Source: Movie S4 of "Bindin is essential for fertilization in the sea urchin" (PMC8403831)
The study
The authors inject Cas9 mRNA and guide RNAs against the bindin gene into freshly fertilized eggs of the sea urchin Hemicentrotus pulcherrimus, raise the animals to sexual maturity, and test their gametes. Bindin is a protein of the sperm acrosome, long proposed to act in sperm-egg interaction.

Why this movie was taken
Movies S1-S4 are cited together where the authors describe mixing bindin knockout sperm with eggs. This one is therefore probably wild-type eggs with bindin knockout sperm, but the paper's text does not say what each movie shows, and a wild-type sperm control cannot be excluded. Single panel, apparently transmitted light, with no fluorescent marker, labels, clock or scale bar. The file has 302 frames; the frame interval and the time after sperm addition are not given. In the paper, fertilization is judged by whether a fertilization envelope forms around the egg.

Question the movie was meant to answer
How do the sperm behave around the eggs, and do the eggs show any visible response during the recording?

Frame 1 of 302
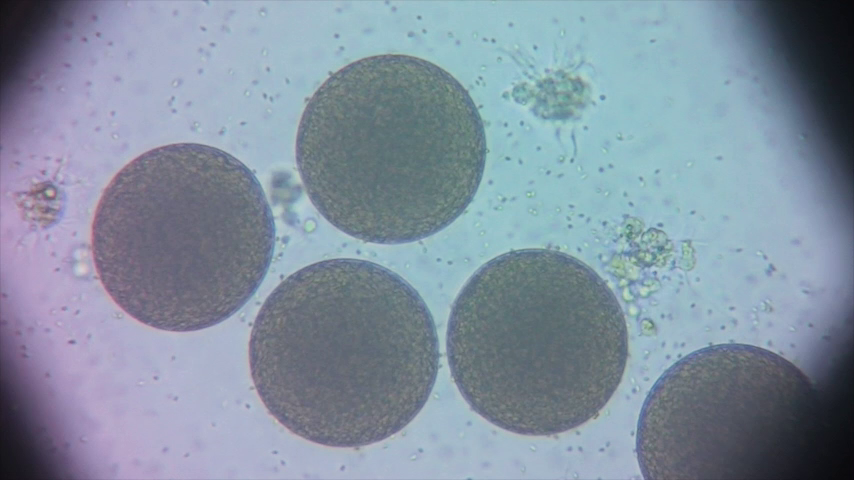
Five sea urchin eggs, one partly out of view, sit among many sperm, and none has visibly responded to them yet. Each egg is a single large cell packed with yolk, which makes it opaque and granular; the small dark specks between the eggs are mostly sperm heads, their tails too fine to resolve here.

In sea urchins generally, egg jelly triggers the sperm's acrosome reaction, which exposes bindin on the acrosomal process. Bindin is thought to attach the sperm to the egg's vitelline layer before the membranes fuse. Fusion sends a calcium wave through the egg, cortical granules empty, and the vitelline layer lifts off within about a minute as the fertilization envelope. If these sperm lack bindin, as is probable, the movie tests whether they can still reach the egg and trigger that response.

Here each egg's outline is tight and smooth, with no clear gap beneath a raised envelope. The eggs therefore look unfertilized, or were caught before the envelope lifts, since the time of sperm addition is unknown. Some specks lie at the egg margins, but one frame cannot separate binding from passing by. The granular clusters with fine projections are probably coelomocytes shed with the gametes.

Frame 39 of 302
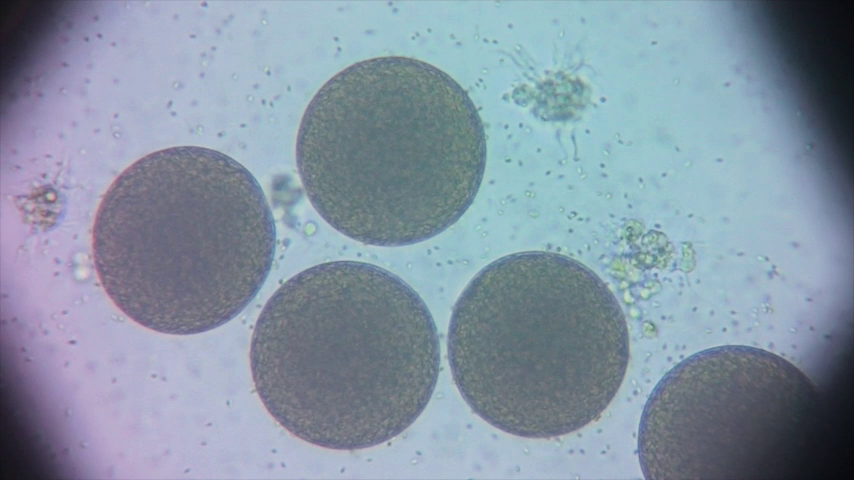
The eggs have still not responded: all five keep a smooth margin with no envelope lifting from any part of it, and their granular cytoplasm looks the same. Nothing visible suggests that a sperm has fused and set off cortical granule release. The absence means little yet, because the frame interval is unknown. At ordinary video speed this stretch would last only a second or two, whereas an envelope generally takes tens of seconds to rise.

About half of the sperm heads between the eggs hold their places relative to the eggs; the rest wander, travel or leave focus. The travelling ones take separate paths: one moves steadily away from the lower egg over about a tenth of an egg diameter, while its neighbours stay put, so it is probably swimming slowly rather than drifting on a current. The stationary ones are probably stuck to the glass by their heads, or not swimming; tails are not resolved, so beating cannot be judged. Sperm do not visibly accumulate on the egg surfaces. A few specks keep exactly the same place on each margin and could be attached, stuck beside the egg or part of its surface. This cannot yet be assigned to loss of bindin.

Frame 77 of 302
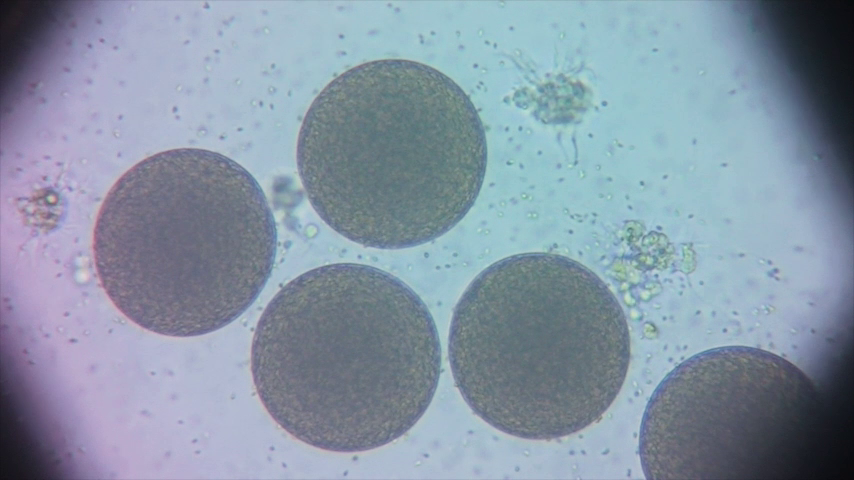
The eggs remain unactivated as far as can be seen: none raises an envelope, even over part of its surface, and the cortex of the upper egg keeps the same tight edge throughout. A fusing sperm would normally start cortical granule release at its entry point, so the envelope would first lift there and then spread around the egg. No such local start appears, though with the frame interval unknown this still cannot be called a failure of fertilization.

Some sperm move along the egg surface without staying. One follows the curved margin of the right-hand lower egg for about a fifth of an egg diameter, and others shift along the upper egg's outer margin. They keep close to the egg edge as they go, so they probably touch or nearly touch the surface without being firmly attached. Other heads beside the upper egg keep their places and could be stuck to the glass, held in the egg's transparent jelly, or bound to the vitelline layer; only the last would be the attachment attributed to bindin. Eggs and coelomocyte-like clusters shift slightly together, so the sperm are not visibly pushing individual eggs around.

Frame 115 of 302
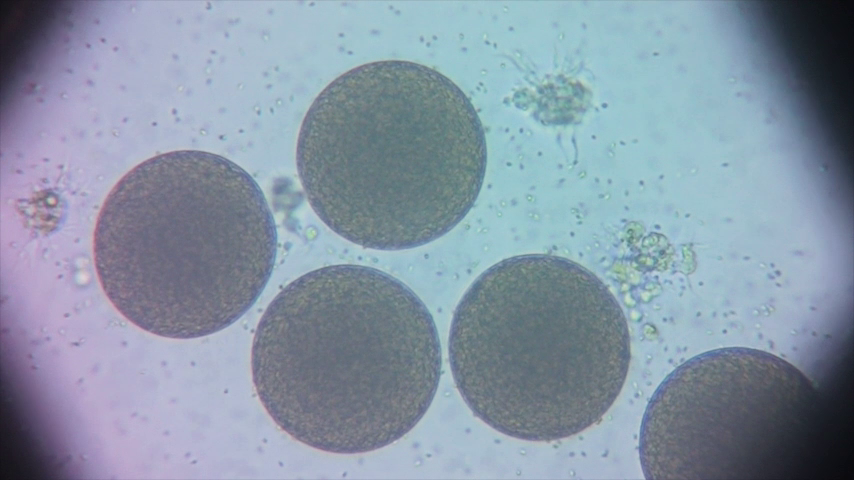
The eggs still show no sign of activation. In the left egg, the margin stays smooth and close to the cytoplasm throughout, with no local lift that would mark cortical granules emptying beneath the vitelline layer. The other eggs look equally unchanged, and the unknown frame interval still limits what that means.

A sperm swims past the left egg without stopping: it starts just off the outer margin and moves on a smooth path for nearly a quarter of an egg diameter, passing a pair of heads that stay put. A second sperm shifts back and forth close to the top of the same egg. A common current would carry loose sperm together, so at least these are probably swimming, though slowly. If they are knockouts, this would fit bindin acting at the egg surface rather than in motility; bindin-null sperm of this species were reported to swim like wild type [PMC8566474]. No growing collar of sperm appears on the egg's visible edge, but that does not exclude a few bound sperm, or sperm attached above or below the opaque egg.

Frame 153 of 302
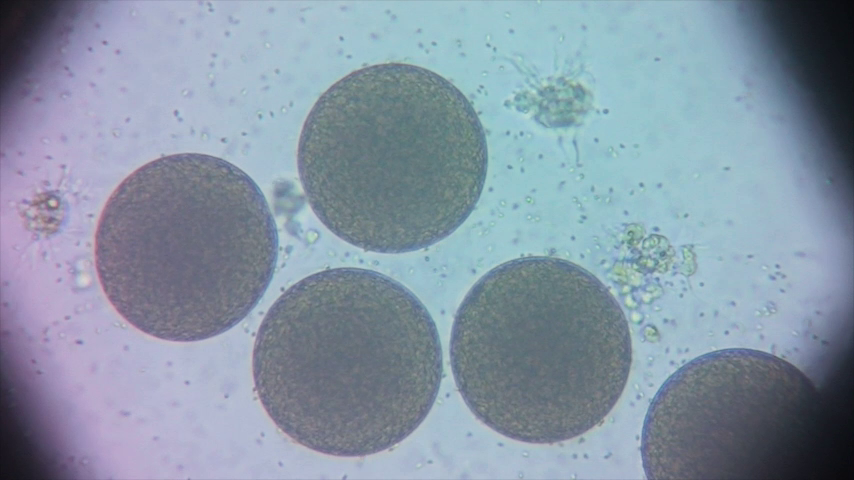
The eggs remain unactivated halfway through the recording. The upper egg keeps the same diameter, and its vitelline layer stays tight against the granular cortex all the way round, so no cortical granule release is visible there or in its neighbours.

Sperm skim the upper egg's surface without stopping. One follows its outer margin for more than a quarter of an egg diameter, keeping close to the edge as the egg curves, while others move along the same stretch. This is what contact without firm attachment should look like, although the true gap between head and vitelline layer cannot be resolved. A few specks on the lower edge of the same egg do keep their places; if these are sperm, they could be attached to the surface or held in its jelly. Neither kind of contact would by itself activate the egg, because the calcium wave generally follows membrane fusion. Skimming sperm and no envelope would fit a block at attachment, where bindin is thought to act, but it would equally fit too short a recording. The eggs and the stationary material drift slightly together, so moving with the egg does not prove that a speck is bound to it.

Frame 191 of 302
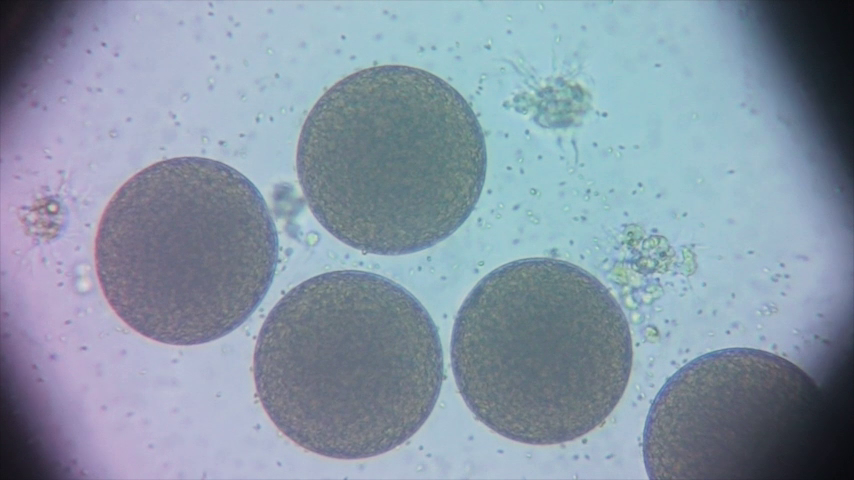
The eggs stay in their unactivated state. In the left egg the vitelline layer remains pressed against the granular cortex all the way round, and no neighbouring egg shows even a local lift, so there is still no visible sign of cortical granule release.

Some sperm close to the eggs are held without touching the visible edge. One head just above the left egg keeps the same small gap from its margin throughout, less than a tenth of the egg's diameter. It is probably caught in the transparent jelly coat or stuck to the glass, rather than bound to the vitelline layer at that edge, so its immobility does not show bindin-mediated attachment. Other sperm touch or nearly touch an egg and move on: at the right-hand lower egg, two heads creep the same way along the upper margin, one of them for about a sixth of an egg diameter. The egg surface there does not hold them in place. If these sperm lack bindin, surface contact without attachment or activation would fit a block at the egg surface, but the unknown elapsed time still prevents that conclusion.

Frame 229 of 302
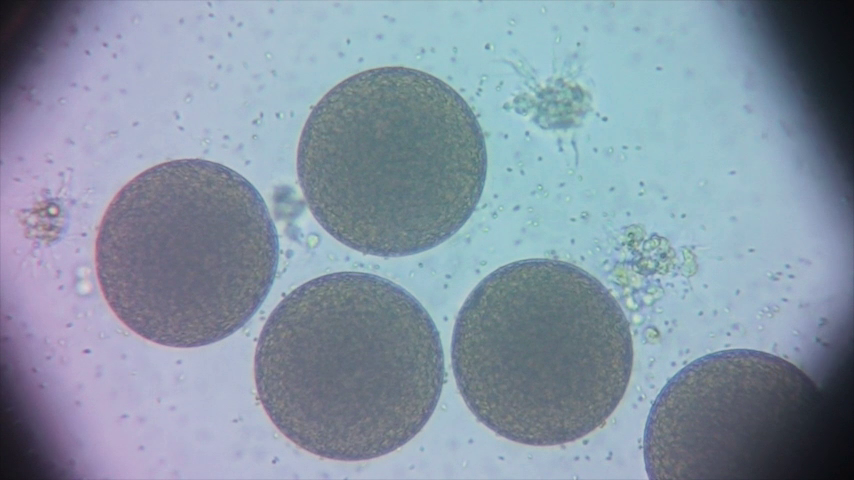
The eggs show no sign of activation: the vitelline layer stays close against the granular cortex in every visible egg, and the left egg's outline shows no local lift at any point in this interval. A fertilization envelope generally hardens and persists for hours once raised, so its absence also argues that none of these eggs completed a normal fertilization response before filming began. Either the sperm were added very recently or they are failing to activate the eggs; without timing or a known control, the movie cannot separate these.

One sperm swims clearly: in the open water beyond the cluster next to the upper egg, it follows a smooth curved path for almost half an egg diameter, its head turning with the path, while two nearby heads stay where they are. Curved swimming is usual for sea urchin sperm near a surface, so at least one sperm here has a working tail. Several heads between the left and upper eggs stay in place while a few neighbours shift. The held ones lie clear of the visible egg edges, probably in jelly or on the glass, and their persistence is not evidence of binding to the vitelline layer. No sperm build up along the egg margins.

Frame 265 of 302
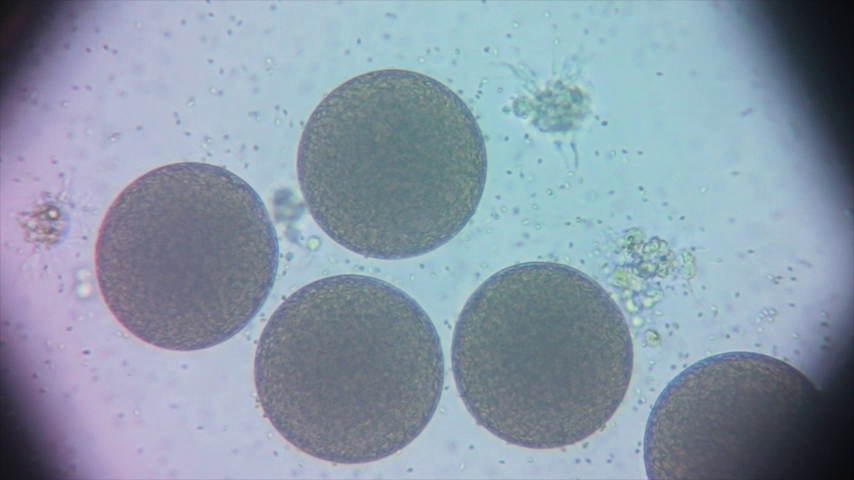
The eggs remain unactivated: over this interval, neither the upper egg nor its neighbours change in diameter or separate a vitelline layer from the granular cortex, so there is still no visible evidence of cortical granule release. The eggs shift very slightly, but the coelomocyte-like clusters and nearby sperm shift with them, which points to movement of the whole preparation rather than to sperm pushing the eggs.

Between the upper egg and the adjacent cluster, a short row of sperm heads keeps its spacing, so these cells are not swimming freely; they are probably stuck to the glass or held in jelly. On the upper egg itself, a sperm again moves along the margin, for almost a quarter of an egg diameter, without being caught. Sperm pass along the visible egg margins but do not gather there.

Loss of bindin could explain this quiet, but so could poor motility in most of the sperm, eggs unable to respond, or too short a recording. This movie alone does not show that these eggs can be fertilized.

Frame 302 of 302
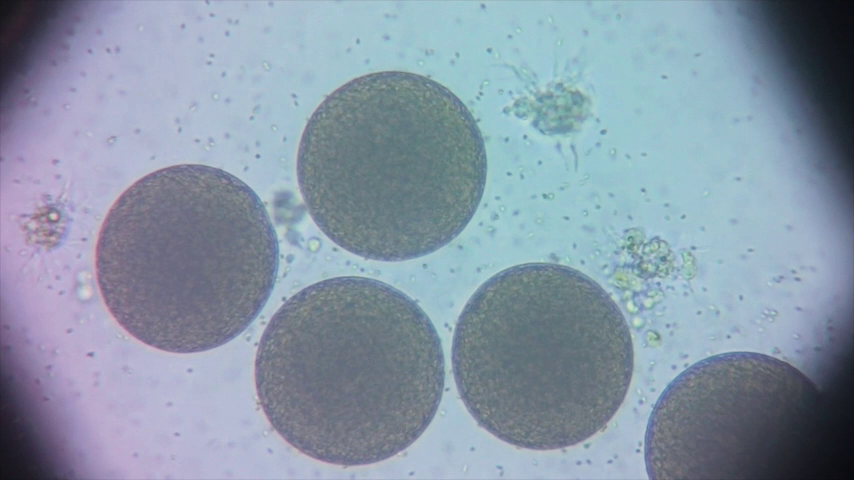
The eggs end the recording as they began it, unactivated: in the left egg and its neighbours the vitelline layer stays against the granular cortex, with no local lift or widening gap. No egg shows visible cortical granule release at any point sampled.

Above the left egg, most sperm heads keep their spacing or wander only slightly, while a few shift or fade. At the right-hand lower egg, another sperm moves along the upper margin for about a seventh of an egg diameter, over the same stretch that earlier sperm travelled, and does not settle. A few specks also persist in the narrow gap between the left and lower eggs, but contact there could be binding, jelly trapping or crowding.

Sperm near eggs without envelopes is what loss of bindin should produce if attachment or fusion fails. Confirming that needs the elapsed time, and wild-type sperm raising envelopes on the same eggs.

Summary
In sea urchins generally, egg jelly triggers the sperm's acrosome reaction and exposes bindin, which attaches sperm to the vitelline layer. Membrane fusion then sets off a calcium wave and cortical granule release, lifting the fertilization envelope. In frames 1-302, five eggs sit among many sperm without showing that last response. The four whole eggs keep their diameter to within about half a percent, and every egg keeps its granular cytoplasm and tight margin, so neither local nor complete envelope lifting is visible.

About half of the sperm heads between the eggs hold their places over any stretch of some 40 frames, probably stuck to glass or held in jelly. The rest wander, and a few follow steady paths: one passes the left egg (frames 78-110) and another swims a smooth arc of almost half an egg diameter (frames 200-229). Sperm also skim along egg margins without staying, notably on the upper egg (frames 120-167) and the right-hand lower egg (frames 161-205 and 277-299). A few specks keep fixed places on each margin, but no collar builds up. By frame 302 the eggs and coelomocyte-like clusters have shifted by up to about 12% of an egg diameter and turned together by about one degree, while the edge of the lit field stays still. The preparation moved, and sperm did not visibly push individual eggs. Real time is unknown.

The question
The movie answers partly. No egg shows an envelope in frames 1-302, although the fifth is only partly in view. In companion Movie S1 envelopes stand about a quarter of an egg diameter off the eggs, so a full one would be obvious here. Sperm do reach the egg surfaces: some move along them and leave, while fixed specks could be bound, trapped or part of the surface. Companion Movie S3 shows eggs without envelopes but with heads several times denser around most eggs than farther away; no such collar exists here. The outcome fits bindin knockout sperm reaching eggs without attaching to or activating them; in related work bindin-null sperm neither bound nor fertilized eggs even at high concentration [PMC8566474]. It does not show that bindin loss is the cause, because sperm genotype, time since mixing and frame interval are unknown, and this clip does not show these eggs responding to wild-type sperm.

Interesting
First, sperm slide along the upper and right-hand lower eggs, following the curve of the surface, and move on. This could be contact without adhesion, as expected if bindin is missing, or simply swimmers guided along an obstacle. I am confident of the movement, unsure of true contact. Comparing how long both genotypes stay at the margin, on the same eggs, would test it.

Second, most sperm are stationary or slow, and few travel steadily. Bindin-null sperm of this species were reported to swim at wild-type speed and to undergo the acrosome reaction [PMC8566474], so slow sperm here would more likely reflect age, glass contact or jelly than genotype. It could still contribute to the lack of activation. High-speed dark-field tracking of both genotypes in the same chamber would test it.

Third, the two lower eggs stay separated by only about a thirtieth of an egg diameter. Intact jelly would usually keep eggs farther apart, so it may be thin, compressed or removed. That would weaken jelly trapping as an explanation for held sperm, and could reduce acrosome reactions whatever the sperm's genotype. Confidence is low; India ink would reveal the jelly.

